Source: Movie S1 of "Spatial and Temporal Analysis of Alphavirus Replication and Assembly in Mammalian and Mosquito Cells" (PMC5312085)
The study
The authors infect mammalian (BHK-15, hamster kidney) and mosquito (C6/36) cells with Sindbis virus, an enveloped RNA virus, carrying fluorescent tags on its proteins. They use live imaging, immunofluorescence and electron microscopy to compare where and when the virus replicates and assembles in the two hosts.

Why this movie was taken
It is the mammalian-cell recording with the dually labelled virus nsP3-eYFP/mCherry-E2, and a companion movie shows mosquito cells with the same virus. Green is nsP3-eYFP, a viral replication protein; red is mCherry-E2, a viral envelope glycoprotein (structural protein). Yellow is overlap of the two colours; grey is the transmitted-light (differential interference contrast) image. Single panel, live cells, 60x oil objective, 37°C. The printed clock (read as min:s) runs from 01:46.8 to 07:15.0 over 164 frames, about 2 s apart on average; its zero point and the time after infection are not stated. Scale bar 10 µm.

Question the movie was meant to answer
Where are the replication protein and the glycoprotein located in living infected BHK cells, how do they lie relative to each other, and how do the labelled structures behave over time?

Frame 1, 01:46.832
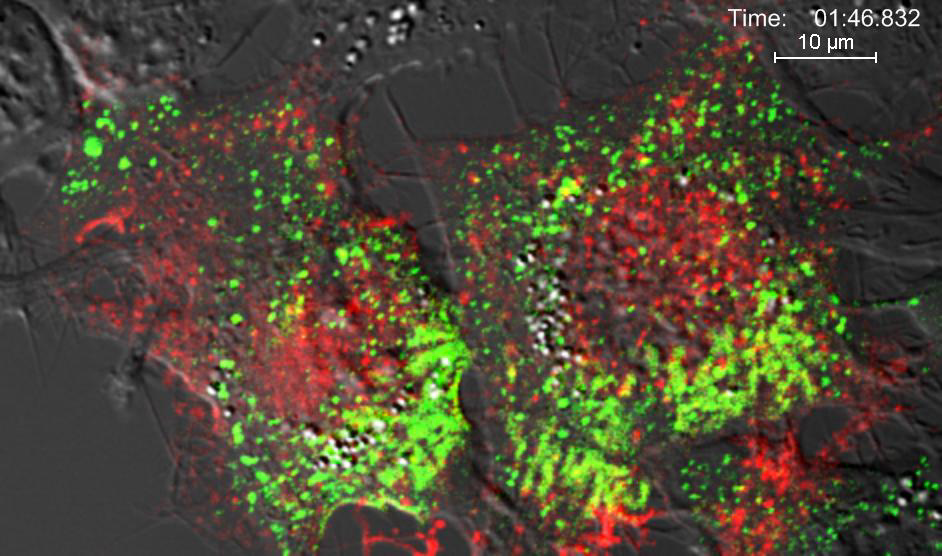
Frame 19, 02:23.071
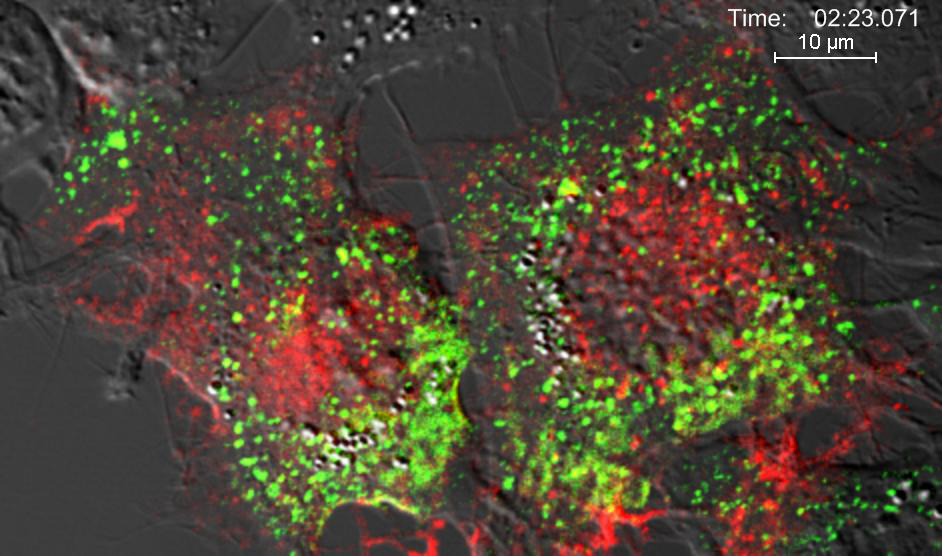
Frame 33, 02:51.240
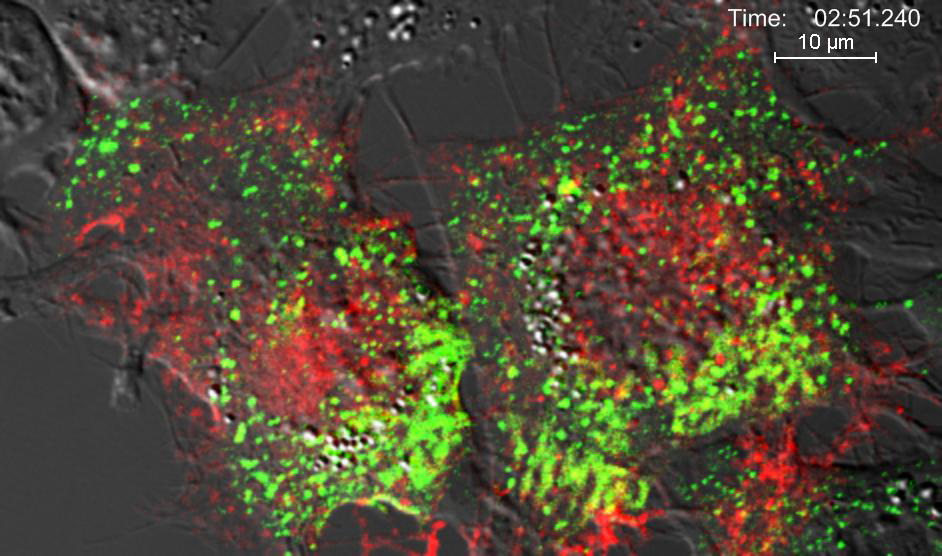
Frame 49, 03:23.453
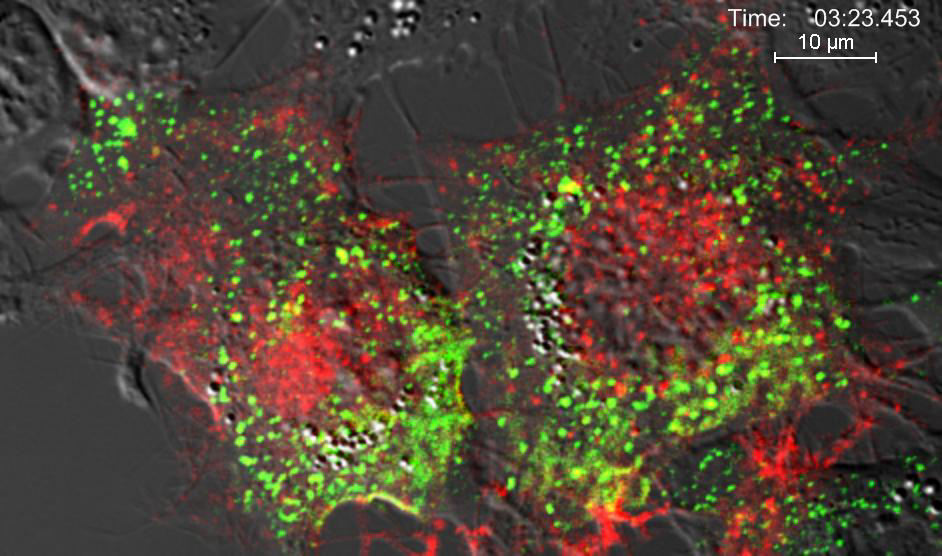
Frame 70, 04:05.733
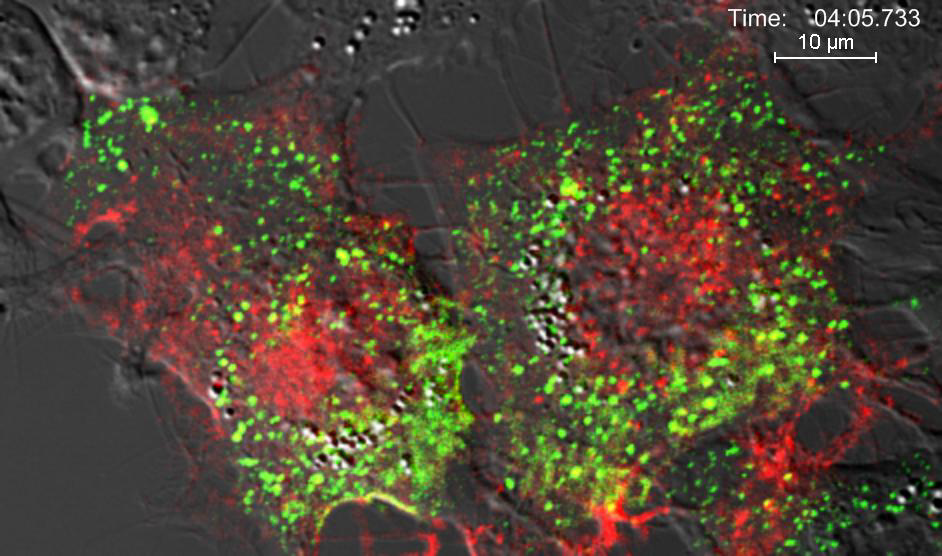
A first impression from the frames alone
NsP3 sheets carry regular stripes about 1.5–2 µm apart and appear to lie in a thin layer, perhaps on the substrate side. Seen: the sheets show near-parallel bars (clear in frames 1–14, 33–47) with some E2 overlap. The bars blur and return in the same places within seconds, then stay diffuse after about frame 70. The background does not mention such order. Seen: the E2-rich fibres in the cell-free gap under the left cell's concave edge are strongest in the same early part of the movie and weaken later. Inference: if those fibres are adherent, the striped layer is near the basal membrane, and the stripes could be replication membranes filling the spaces between stress fibres or adhesions, or lying along membrane folds. Established: alphavirus spherules form at the plasma membrane. The one-sided placement is also unexplained.

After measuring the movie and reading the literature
Viral replication protein forms bars in one patch
In one patch of one Sindbis-infected hamster cell, a viral replication protein forms about five roughly parallel bars that also appear to carry the viral surface protein, within a thin layer that is probably low in the cell near the glass.

What cannot be tested here comes first: these cells have no z-stack, actin label or membrane dye, so the position on the glass side and any role of stress fibres stay inference.

Two large infected BHK cells carry dense one-sided patches of the replication protein nsP3. The first reader saw regular stripes throughout them. Clear bars exist in 1 of 5 regions measured, in one cell. There, spacing is 1.55-1.59 um and orientation coherence 0.58-0.66, against 0.01-0.14 in control areas in the same frames; but the puncta control reached 0.38 later in the movie, so the weak order in other sheets (up to 0.36) means nothing. Five bars are separated by gaps of 1.1 to 2.0 um. They are roughly parallel rather than regular.

The fading and return is focus. The 3 of 3 sheets measured, in two cells, brighten and dim together (r 0.98-0.99), including the dip at frames 25-26 and the step after frame 47. Edge E2, fibres in the gap and two cell-free DIC areas follow, while Golgi-like E2 (-0.86) and lipid droplets (-0.63) do the opposite. A focal plane rising from a low layer into the cell body explains this best. Not every trace agrees: two other DIC areas barely follow (0.27, 0.26), the star-shaped E2 junction does not (-0.30), and green puncta at the top of the right cell (0.69) and E2 over the nucleus (0.64) partly follow. A thin low layer is likely, not proved.

E2 does not fill the gaps. It peaks with nsP3 (zero-lag 0.83-0.91), with a red/green slope of 0.34 against 0.09-0.13 at isolated green puncta. The two ratios were computed differently and some green is clipped, so E2 in the bars is probable only. The authors place both proteins on the plasma membrane, so shared membrane would be no surprise.

The cause of the gaps is untested. The DIC image shows no matching lines. Infected BHK cells have actin fibres (Fig. 3F), but replication markers were not imaged with actin.

Fig. 7A shows the same bars without comment, and Fig. 3A and 3C show one-sided, branched dsRNA patches. The patches are therefore already in the source. Bars appeared in 0 of 3 other movies, a weak negative. Nearest opened papers are the source and a review describing plasma-membrane spherules with actin-dependent uptake. What is left as new is small: one barred patch, in-phase E2, and focus evidence for a thin layer.

Next test: TIRF or z-stacks with actin and membrane dye.

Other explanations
1. Chance alignment in a branched network of patches. For: 1 of 5 regions barred, uneven gaps, branched dsRNA patches in fixed cells. Against: coherence 0.58-0.66, above every control value including 0.38. About 0.4.
2. Cortical ER or flattened vesicles holding both proteins. Cannot be excluded by light microscopy; the paper's TEM puts spherules on plasma membrane and CPV-I. About 0.2.
3. Vesicles lined up on cytoskeletal tracks. Against: bars are continuous and round puncta remain when they fade. About 0.1.
4. Bleed-through makes all red in the bars. Against: slope 0.34 vs 0.09-0.13, with the caveats above. About 0.2.
5. Real dissolution at frames 48-49. Against: simultaneous in two cells, with opposite change in Golgi and droplets. About 0.07; slow change later is not excluded.
6. Compression or scan artefact. Against: oblique and confined to one patch. Under 0.03.

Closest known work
Nearest opened: PMC5312085 (source): nsP3 at the plasma membrane and images of one-sided dsRNA/nsP3 patches. Left as new: only the barred order of one patch, its in-phase E2, and the focus evidence for a thin low layer.
PMC8399458 (opened in passages): review; spherules on the plasma membrane, taken up in a PI3-kinase/actin-dependent way; same compartment, no barred arrangement in the passages read.
PMC12005498 (opened in passages): SFV nsP3 neighbours include cytoskeletal and membrane-remodelling proteins; no bars in the passages read. It cites Spuul et al. 2010 (PMC2897599), not opened.
PMC9633065, PMC9239085 (abstract openings only): chikungunya spherules at the plasma membrane. PMC11231315 (abstract opening only): fibroblast cortex has distinct spectrin meshwork densities; no virus.
Searches reached only open PMC titles and abstracts; older Sindbis nsP3 imaging papers did not come up.

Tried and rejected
Repeated frames: none. DIC folds under the bars: no match, largest |r| 0.20 over shifts. E2 filling the gaps between bars: rejected, in phase. Stripes in all sheets: rejected, 1 of 5 regions. Late loss as bar-specific: rejected, control puncta lose their pattern too. Green trace along the left cell's concave edge: unusable, box nearly empty (1-2), r 0.20. E2 intensity in the barred patch (r 0.87) not used as independent evidence, since bleed-through contributes.

